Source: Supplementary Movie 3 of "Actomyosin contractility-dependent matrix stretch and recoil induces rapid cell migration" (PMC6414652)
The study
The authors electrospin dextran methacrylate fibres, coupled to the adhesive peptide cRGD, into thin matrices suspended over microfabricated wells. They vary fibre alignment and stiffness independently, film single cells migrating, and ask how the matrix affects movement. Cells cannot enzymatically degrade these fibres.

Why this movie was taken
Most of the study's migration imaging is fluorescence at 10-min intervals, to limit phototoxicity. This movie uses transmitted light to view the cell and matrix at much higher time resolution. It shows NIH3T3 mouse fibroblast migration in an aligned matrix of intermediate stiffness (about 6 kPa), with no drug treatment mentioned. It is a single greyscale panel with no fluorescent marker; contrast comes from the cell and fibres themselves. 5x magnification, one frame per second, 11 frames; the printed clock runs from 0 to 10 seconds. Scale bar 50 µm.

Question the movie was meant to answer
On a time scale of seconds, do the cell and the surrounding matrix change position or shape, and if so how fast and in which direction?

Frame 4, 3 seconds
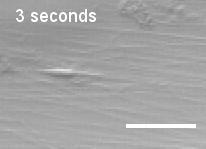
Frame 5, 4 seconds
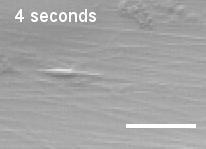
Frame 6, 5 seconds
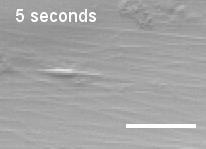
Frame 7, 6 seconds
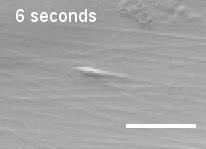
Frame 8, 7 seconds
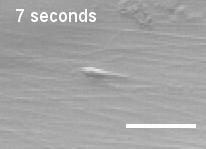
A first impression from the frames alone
Much of the front's advance may be matrix returning to rest, so progress relative to the fibres may be smaller than it appears. Seen: the front moves about 18 µm and the tracked flank fibres about 10-12 µm the same way. Inference: if the front still grips fibres that had been pulled back, much of its movement only recovers earlier matrix displacement, and the front's gain relative to those fibres is about 6-8 µm or less. The real gain along the matrix would then have been made earlier, when the front reached and gripped new fibre, and also by the rear in the jump. Tracking in the laboratory frame would misdate when the cell advanced along its substrate.

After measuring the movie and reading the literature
Fibres springing back carry the cell's front forward
When a stretched fibroblast lets go at the back and jumps, in 2 of 4 filmed jumps most of its thin front tip's sudden advance matched fibres beside it springing forward, while one jump was undecided and one appeared, by eye, to go the other way.

What could not be tested comes first. Movie 3 shows no loading, its fibres under the tip cannot be matched, and no adhesion marker was used to show which fibres the front grips. Movie 5 was judged by eye and Movie 6 was not analysed; no calls remain.

A fibroblast in a soft aligned fibre sheet sits stretched for six frames and then jumps right within one second. The first reader asked whether the front's share is progress along the fibres or fibres springing back with the front attached.

The observation is confirmed in this one cell. The tip advances about 18 µm between frames 6 and 7, and fibres below and ahead of it move 8-12 µm the same way. The method recovers an imposed shift in 6 of 6 patches. But fibres above the cell barely move, so the tip's excess is 6-10 µm against one flank and about 16-19 µm against the other. Movie 3 alone leaves the interpretation undecided.

Across four jumps, two support it. In Movie 4 a bead beside the thin tip moves 42 pixels at recoil and the tip about 50, a net gain of about 5 µm out of 31. In Movie 2 the tip gains only about 8-12 µm over adjacent fibres in a 50 µm jump, after gaining 28-31 µm along them during 35 minutes of near standstill. In Movie 5, by eye, the front goes about 41 µm and a fibre ahead about 17 µm, against the claim.

Several measurements narrow it further. In Movie 4 the thick body front outruns its neighbouring bead by about 16 µm, beads ahead of the tip move less than the tip, and the apparent earlier gain compares two different protrusions. In Movie 2, side fibres move only 50-72 pixels and tip position before recoil depends on threshold. The nucleus jumps about 94 µm, far more than the fibres, so body and rear make real progress in the jump.

The reading that fits best is that the thin tip can be largely carried while rear and body catch up. Co-motion is seen; grip and cause are inferred. "Returning to rest" is unproved: Movie 2's fibres end beyond their first filmed position.

The source paper supplies the mechanism and draws bead vectors around the front in Fig. 4a. It measures recoil by nuclear centroid. I found no subtraction of fibre motion there or, in the passages read, in the collagen study PMC9098560. This is a modest reframing. Tracking tips and beads across the authors' 25 recoil cells would settle it.

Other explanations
1. Front slides or protrudes over fibres that move as bystanders. For: upper flank still in Movie 3; Movie 5 front outruns its fibre by eye; Movie 4 body front outruns its bead. Against: the bead beside the tip in Movie 4 and fibres beside the tip in Movie 2 move nearly as far as the tip. About 0.25 overall as main account of the tip; 0.4 for Movie 3.
2. Cell-body elasticity. For: the cell shortens by about 15 µm and the rear outruns the front. Against for the front: shortening cannot push a tip forward (inference). About 0.9 that it contributes to rear and body.
3. Stage drift, refocus or splice. Against: opposite signs fore and aft, debris and distant fibres still. Under 0.03. A splice cannot be excluded from pixels alone but the fields match.
4. Correlation aliasing along parallel fibres. Real for left-side patches; unlikely for the lower right flank because of reversible matches and the positive control. About 0.07.
5. Fibres not returning to rest but overshooting or newly pulled. Movie 2 fibres end past their first filmed position (600->556->about 650). Preload before filming would explain it but is untested, so "returning to rest" is unproved. About 0.2.

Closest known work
Nearest, opened: PMC6414652 (source). Same: stretch, rear failure, matrix recoil carrying the cell, bead vectors round the front. Left as new: comparing tip with adjacent fibre displacement, and the possibility that the front's gain along the fibres precedes the jump.
PMC9098560 (opened, passages around search words): bladder cancer cells in collagen, fibre displacement fields opposite at front and rear, relaxation after rear detachment; 10-min steps, displacements up to 7 µm; no jump and no such subtraction in the passages read.
PMC3669322 (not opened, search abstract): model of crawling cells on compliant substrates.
PMC9982589, PMC5809563 (not opened, search abstracts): cells on suspended nanofibres.
Chen's chick fibroblast retraction on glass: only as cited in the source.

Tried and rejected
Whole-field block matching on the left of Movie 3 gave mixed, low-correlation shifts; only reversible matches were trusted. Bead linking in Movie 4 failed twice on a script bug, then kept 8 long tracks; the recoil step was matched by constellation. A brightness threshold in Movie 4 stopped at the thick body front, so a colour-excess profile was used for the thin tip; both results are reported. Movie 2 stiff control: tip about +22 to +35 px while fibres mostly moved +2 to +10 px, with some mismatches; the continuous-intermediate segment was unreliable. Movie 5 read by eye only; Movie 6 opened, not analysed.

